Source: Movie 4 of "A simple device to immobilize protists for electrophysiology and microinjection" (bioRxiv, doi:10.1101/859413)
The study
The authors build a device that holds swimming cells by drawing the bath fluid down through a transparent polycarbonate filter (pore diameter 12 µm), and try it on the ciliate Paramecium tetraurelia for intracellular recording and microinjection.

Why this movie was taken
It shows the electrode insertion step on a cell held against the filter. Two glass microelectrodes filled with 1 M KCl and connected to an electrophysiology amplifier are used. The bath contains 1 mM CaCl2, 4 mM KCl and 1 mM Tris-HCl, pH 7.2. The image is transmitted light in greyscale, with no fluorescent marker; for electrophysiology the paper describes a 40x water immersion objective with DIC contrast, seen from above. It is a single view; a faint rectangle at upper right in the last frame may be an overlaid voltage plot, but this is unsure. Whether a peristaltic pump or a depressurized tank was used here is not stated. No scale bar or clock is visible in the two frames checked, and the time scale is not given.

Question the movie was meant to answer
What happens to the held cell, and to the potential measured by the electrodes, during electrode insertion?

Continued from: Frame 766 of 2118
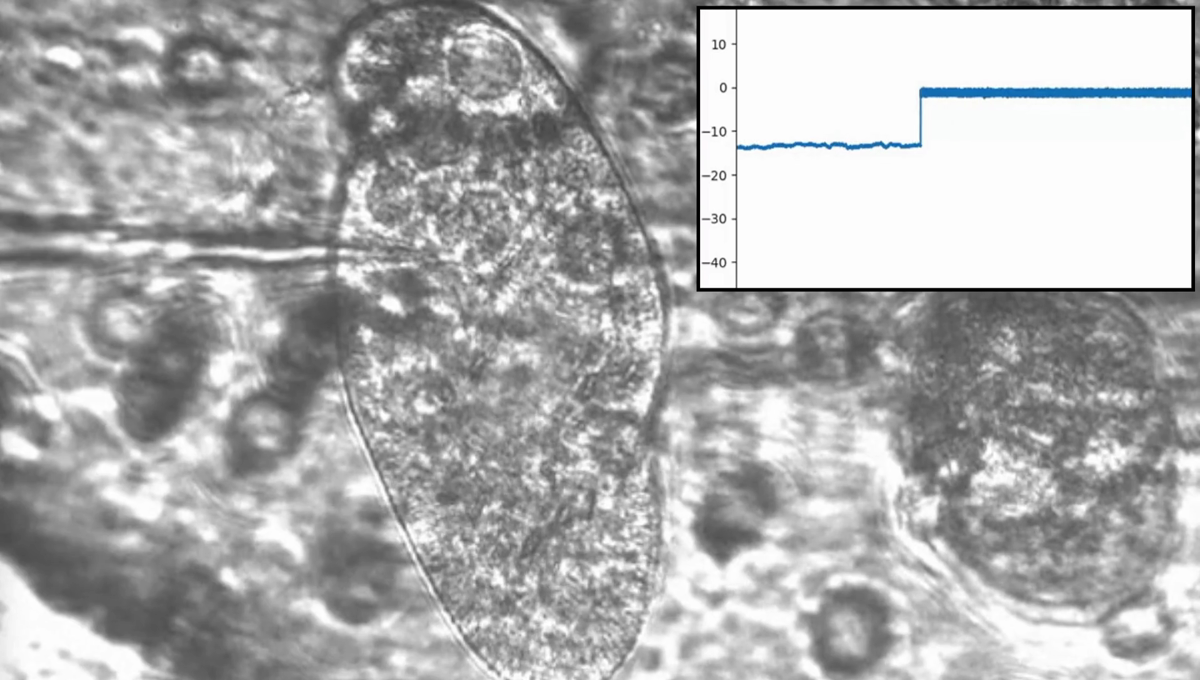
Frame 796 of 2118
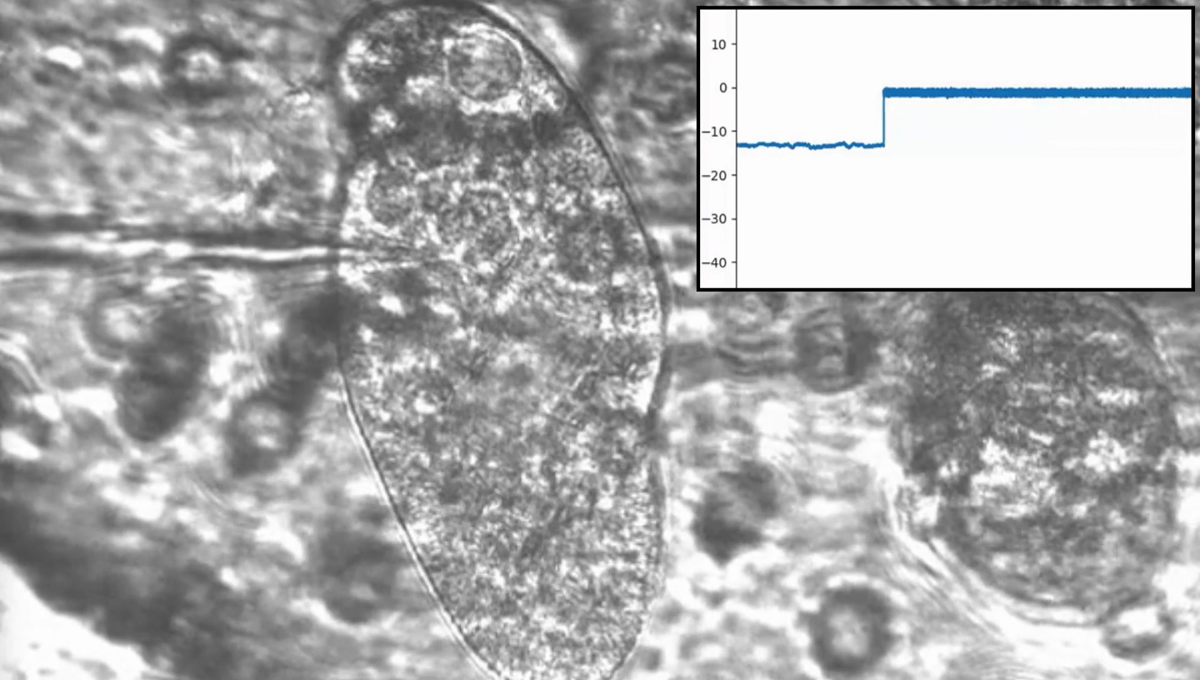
The *Paramecium* remains impaled by the first electrode only, while the second electrode is probably being repositioned beside its opposite flank. The blurred band there moves off the filter pores, leaving them briefly sharper, and then darkens them again. This back-and-forth fits a glass shaft being steered above the focal plane better than movement of the cell, whose outline keeps its place. The pellicle shows no clear dent where the band meets it, and the second electrode still reads about −1 mV, so it has probably not breached the membrane.

Round bodies near the first tip change in clarity but not measurably in position, so no streaming is visible. The vacuole in the clear end stays full and round, neither growing clearly nor collapsing.

The cell's slight pump-driven sway continues, so its stillness is that of a live cell held by pulsing flow and not of a repeated picture.

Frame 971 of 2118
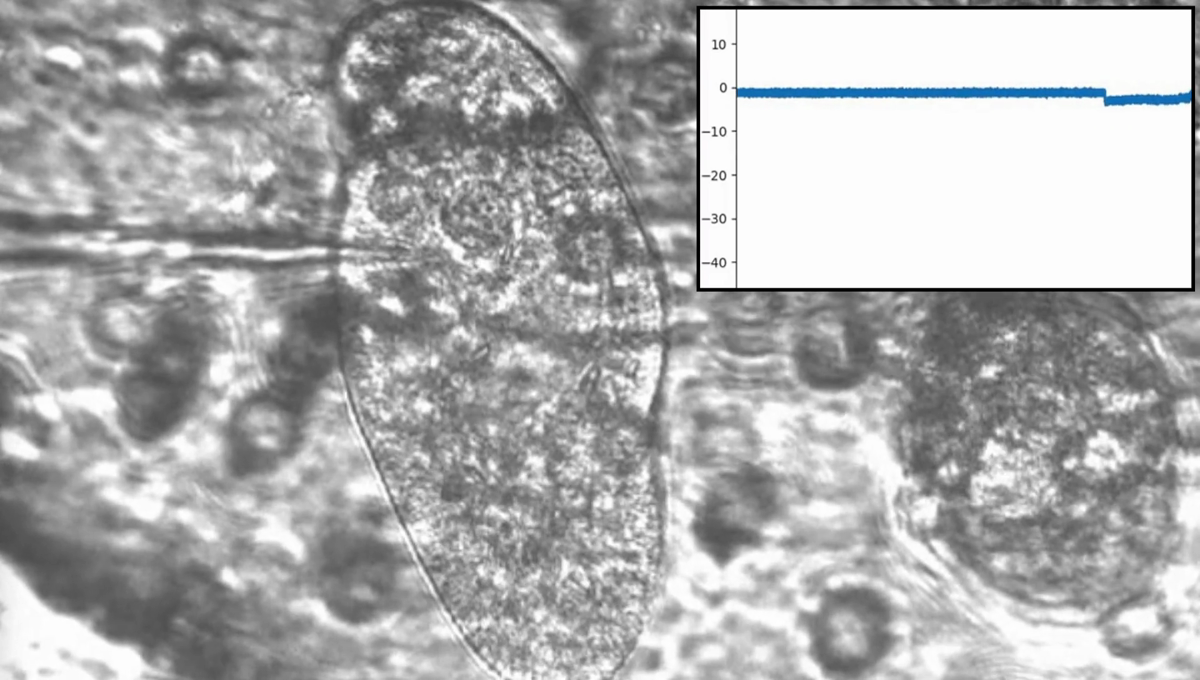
The *Paramecium* expels water here. The round vacuole in the clear end, which had filled slowly for hundreds of frames, begins to shrink near frame 873 and is gone about twenty frames later, while the pellicle and granules around it keep their texture. Slow filling, a sharp outline and rapid collapse are what a contractile vacuole does when it discharges through its pore, so this reading is now well supported, and a change of focus is unlikely. In other work, these vacuoles pump out water that enters by osmosis in dilute baths. The punctured cell therefore still runs this pump.

The second electrode now probably touches the cell: its blurred shaft extends across the opposite flank, and its reading steps from about −1 to −3 mV, then creeps slightly upward. This is far short of the −13 mV last recorded inside, so the tip is probably pressing on the pellicle or only partly through it. The step comes near frame 897, when the vacuole has already collapsed, so contact recorded by this step probably did not trigger the discharge.

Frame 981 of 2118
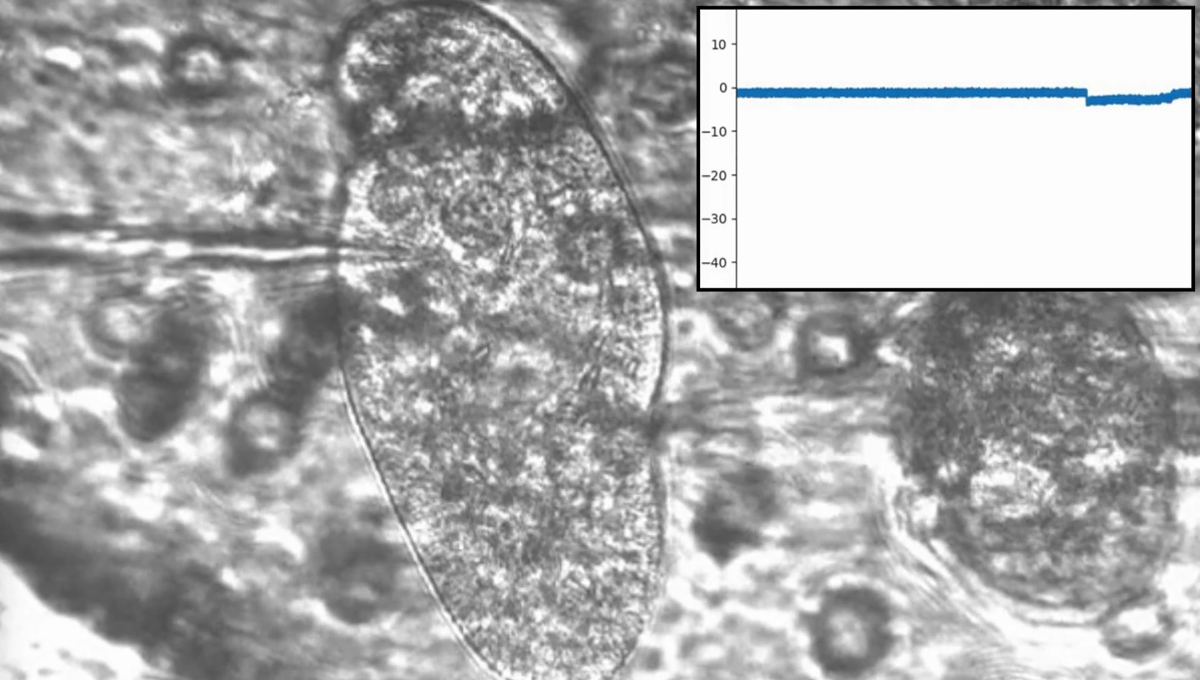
The second electrode has probably lost its brief contact with the *Paramecium*, or eased its pressure, without breaching the membrane. Its reading climbs smoothly from about −3 mV back to its bath level near −1 mV, while its blurred shaft shifts along the flank, away from the end with the clear compartment. Such full reversal favours a tip pressed against the pellicle over the partial entry I also considered. The small offset could have come from the tip being partly blocked at the surface, with no contribution from the cell's own potential. The rise began before the shaft visibly moved, so the seal may have been loosening already.

The shaft now meets the flank at a slight inward bend, but that bend was there before it arrived, so it is not clearly a new dent.

The cell stays pinned with the first electrode in place, and the round body in the clear compartment has not returned; this is too short a time to expect a refilling vacuole.

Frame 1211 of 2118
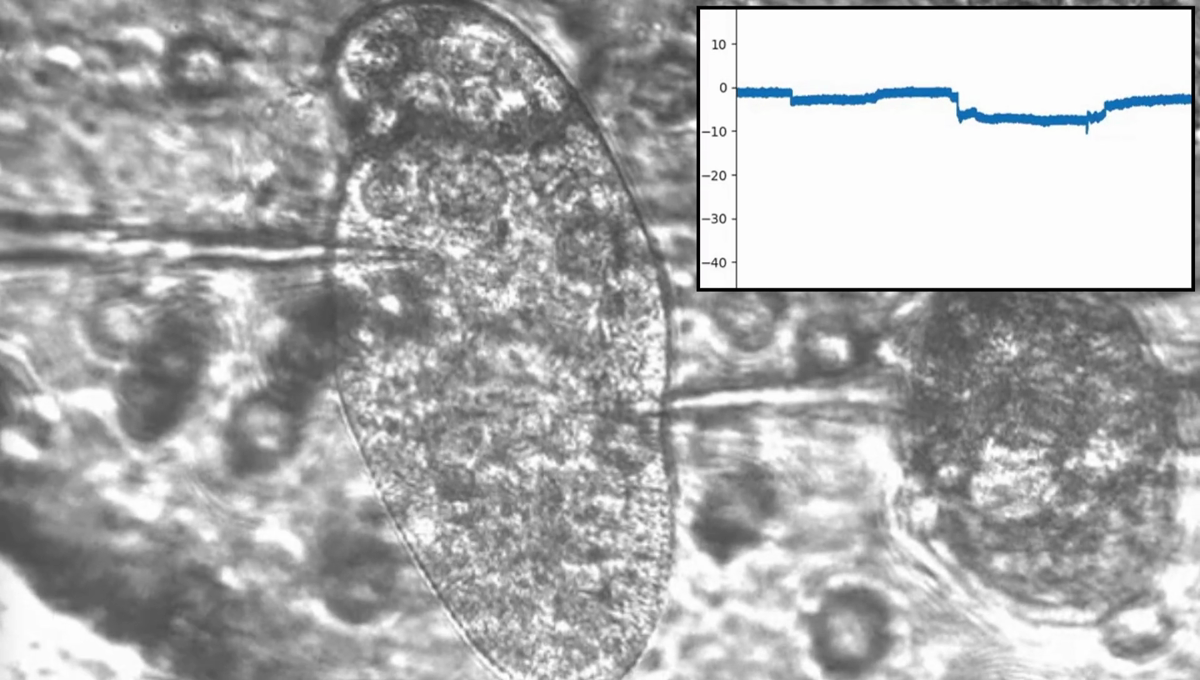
The *Paramecium* now probably has the second electrode through its opposite flank, but the recording it gives is poor. Near frame 1020 the potential first falls from about −1 mV to about −6.5 as the cell shifts slightly under the shaft, then creeps to −7.5 mV, which suggests partial entry or hard pressure on the pellicle. About a hundred frames later the shaft comes into sharp focus, a thin tip appears to continue into the cytoplasm, and both flanks jump outward, broadening this part of the body by almost a tenth, as when the first electrode entered. The tip therefore probably flattens the cell as it passes the pellicle. The inward bend of the flank straightens at the same moment, but it predates this electrode, so it was not simply its dent.

As the tip moves in, the trace flickers briefly toward −10 mV, then rises to about −4 and ends near −3 mV. Deeper entry with a less negative reading could mean that leak around two punctures has depolarized the cell, or that membrane has closed over the tip and isolated it. Without the first electrode's trace these cannot be separated. The brief negative flicker is probably mechanical, not an action potential. The cell stays pinned without visible leakage.

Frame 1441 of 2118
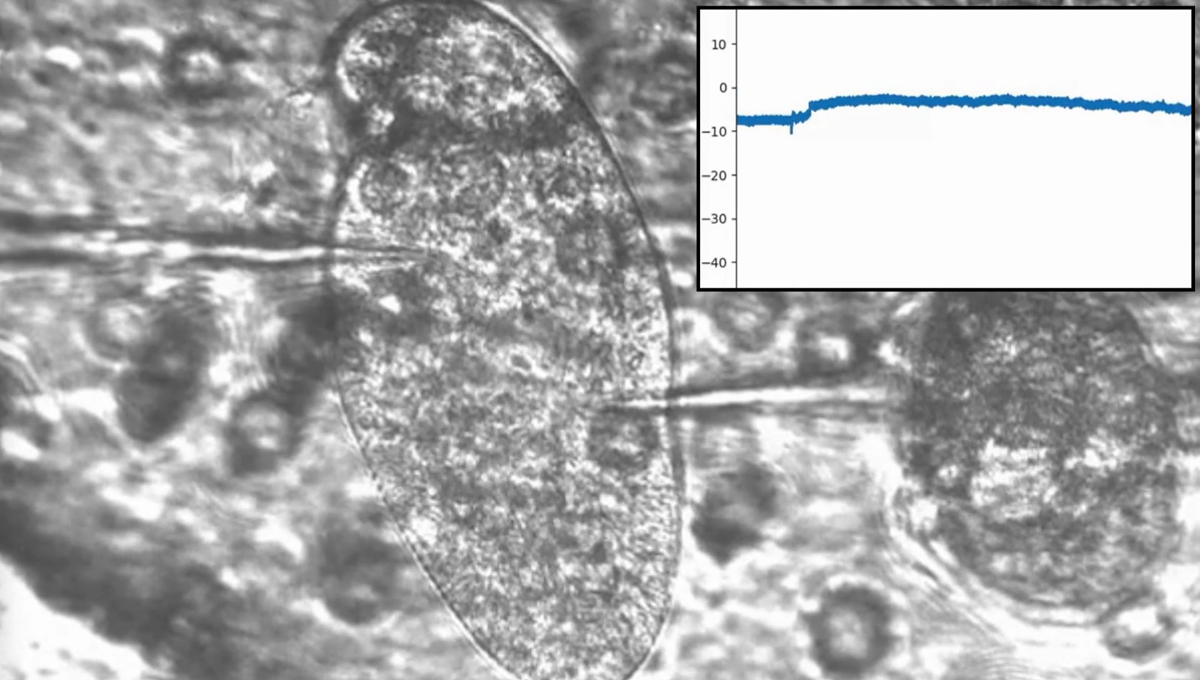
The *Paramecium* now holds both electrodes, and its membrane may be starting to seal around the second. The pellicle on that side eases outward along the almost stationary shaft, by about two percent of the cell's width over the interval, and the tip stands out clearly in the cytoplasm beside a round, vacuole-like body. This supports penetration and suggests that the cortex is still adjusting to the glass, although slight swelling or slow flattening could contribute.

The second electrode reads about −3 mV for most of the interval, then drifts slowly to about −5 mV. A smooth negative drift fits leak closing around the glass, or a film of membrane over the tip giving way, but electrode drift is also possible. It remains well short of the first electrode's last −13 mV, so the cell's true potential is still unsettled. No spike appears.

The round body beside the tip lies where a similar body against this flank was lost soon after the first impalement. It could be that contractile vacuole filled again, but a food vacuole would look similar. The vacuole in the clear end has not clearly returned since its discharge.

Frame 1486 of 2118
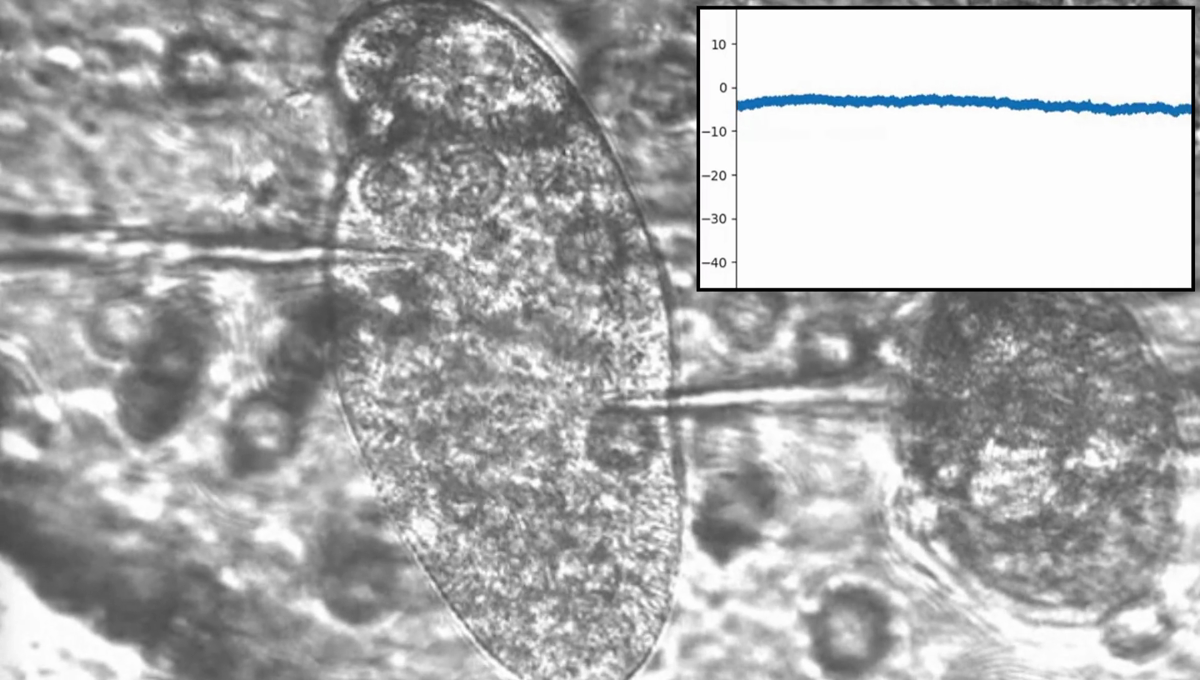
The *Paramecium* holds both electrodes without further visible deformation, and the slow negative drift at the second has levelled off near −5 mV, with ripples of only about 1 mV and no spike. Any sealing around the glass has therefore probably stalled, leaving a leaky puncture or a tip still partly covered by membrane. With the pellicle and shaft both steady apart from the slight pump-driven sway, the plateau does not depend on further movement of the flank. Since the first electrode's reading is not displayed, the potential across the rest of the membrane remains unknown.

Inside, a round body near the pierced flank, toward the clear end, gains a clearer rim, and another near the first tip becomes more distinct, while neither shifts. With no displacement to follow, this is no evidence of streaming; a small change in depth or focus would look the same. No round vacuole has clearly returned in the clear end, so a second cycle of that vacuole is still not seen.

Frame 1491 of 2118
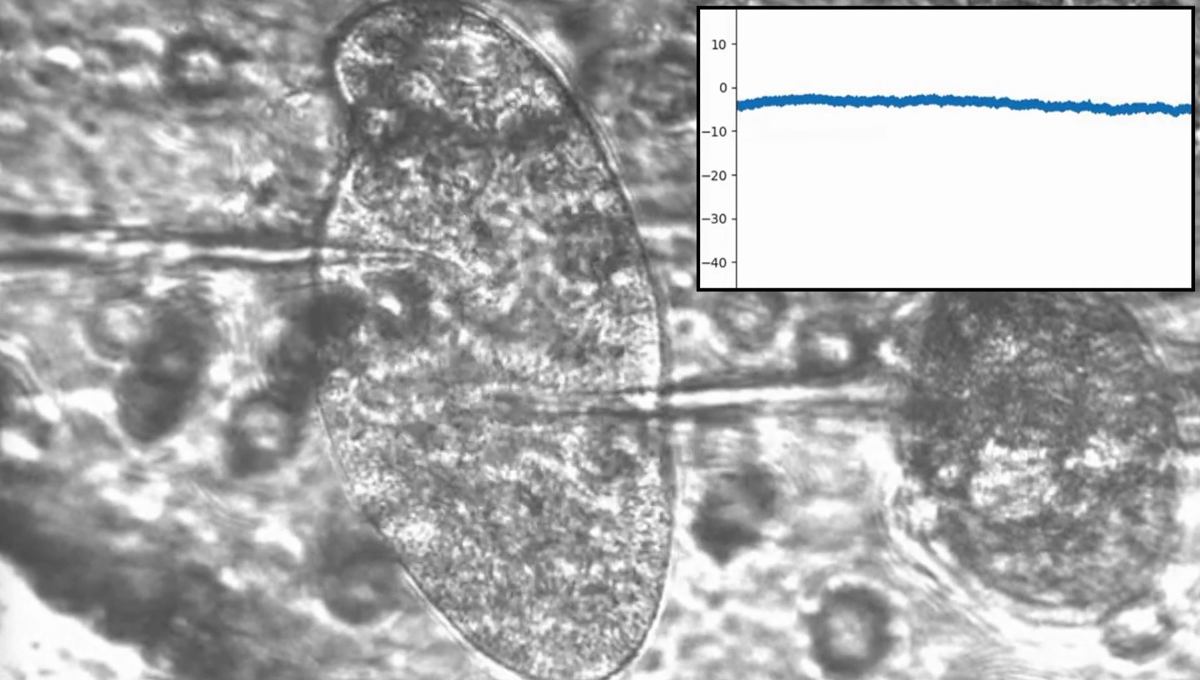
The second electrode has been driven much deeper into the *Paramecium*, pushing the pinned body sideways. In one abrupt step, with little further change, its shaft reaches toward the middle of the cell and is thicker where it crosses the flank. Both flanks shift toward the first electrode, the pierced one by about three percent of the cell's width, while the filter pores and neighbouring cell stay put. The cell therefore yields slightly within the hold of the suction, and no bleb or leak appears.

The push may be an attempt to break a film of membrane still covering the tip, which would explain its weak reading near −5 mV. The displayed trace is unchanged, but it is refreshed only every dozen or so frames, so the electrical result is not yet visible.

The round bodies near both tips lose their outlines or rearrange at the same instant. That is too sudden for streaming and probably reflects displaced, tilted cytoplasm.

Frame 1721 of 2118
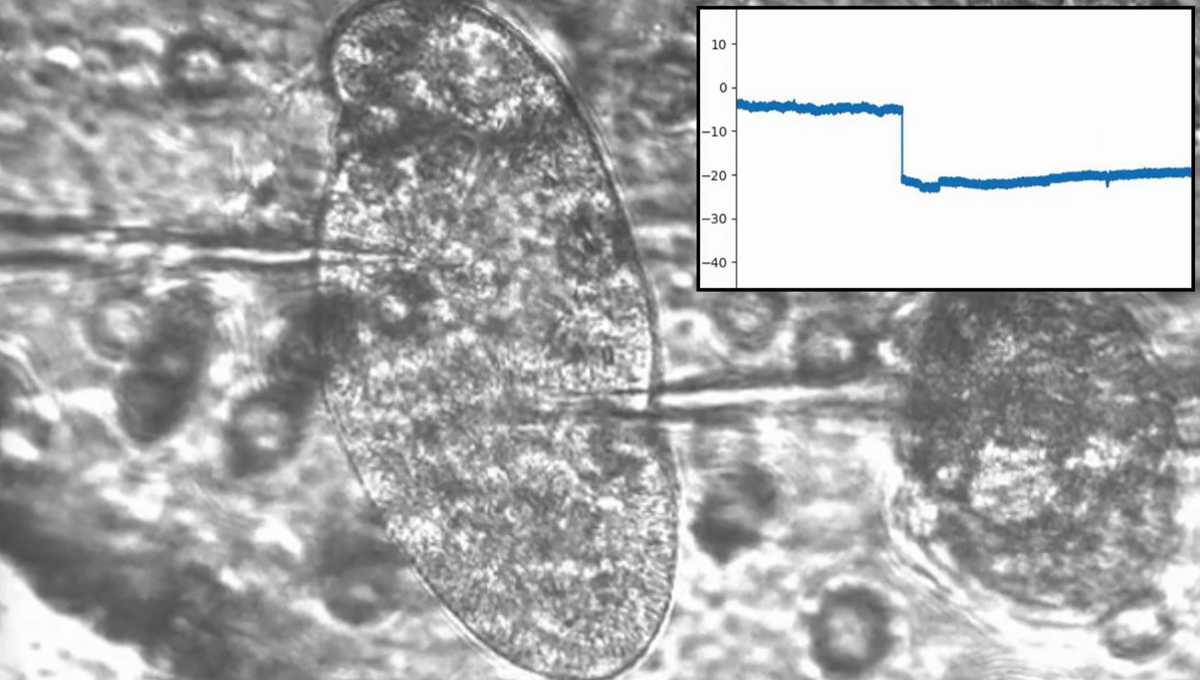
The *Paramecium* now reveals a much more negative interior through its second electrode, probably because the deep push broke a film of membrane covering the tip. The potential falls in one abrupt step from about −5 to −21 mV, and the position of that step in the scrolling record places it close to the push. It dips to −23, jumps back slightly, then creeps up to about −19.5 mV. Since this exceeds the first electrode's last −13 mV, partial sealing of the first wound is possible, as is an offset between electrodes. My earlier idea that leak had depolarized the cell to −2.5 mV is now unlikely. The late creep could be leak around the glass, fading of a mechanically evoked potassium current, or electrode drift.

The only transient is a tiny negative one, too small and of the wrong sign for a calcium action potential. The pierced flank keeps a slight kink at the shaft, without bleb or leakage, so the cell appears to tolerate both electrodes.

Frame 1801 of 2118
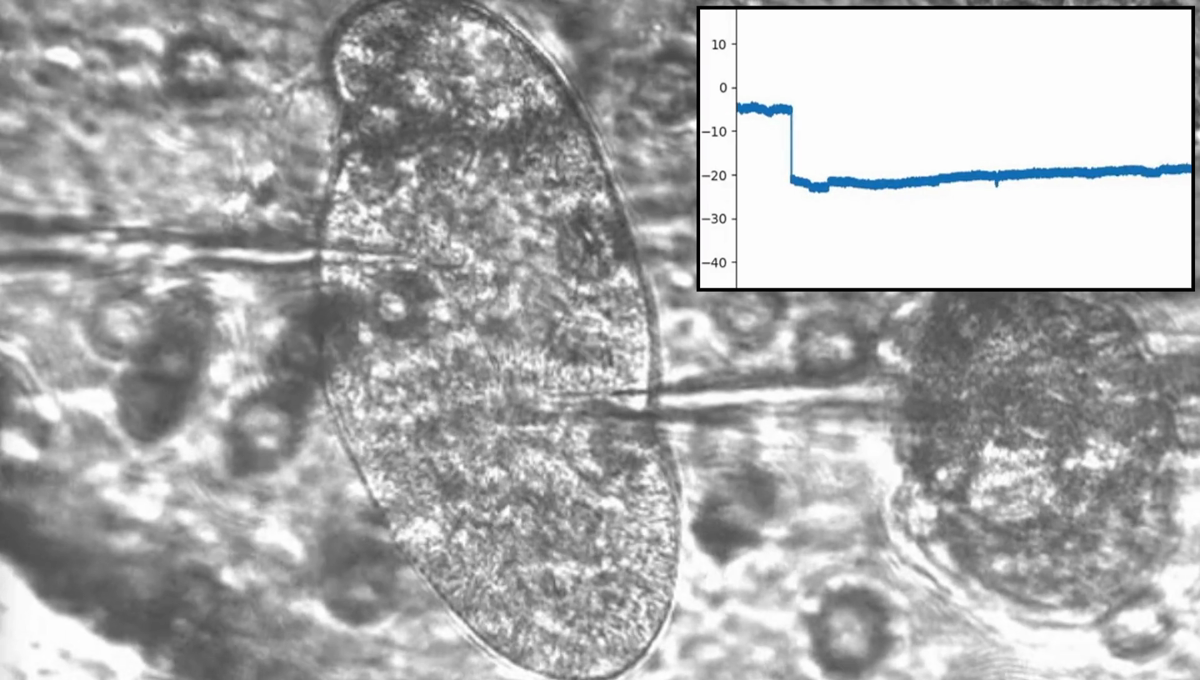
The *Paramecium* holds a stable negative interior with both electrodes in place, and the upward creep is slowing. The reading moves only from about −19.5 to −18.5 mV, more gently than soon after the step. A worsening tear should speed depolarization, so this argues against one. A slowing drift fits a leak settling around the glass or a fading mechanically evoked potassium current, although electrode drift could look the same. No spike appears and the pierced flanks stay unchanged, without bleb or leakage. The record scrolls steadily, and it places the large negative step within about five frames of the deep push, no longer than the plot's own uncertainty. The covering membrane therefore probably gave way during the push itself.

Inside, a round body near the first tip gains a sharper rim, and a dark granular one near the opposite flank rounds up, both almost without moving. They are probably vacuoles changing slightly in depth, and no clear streaming is seen. The clear end changes texture, but no new round body fills there.

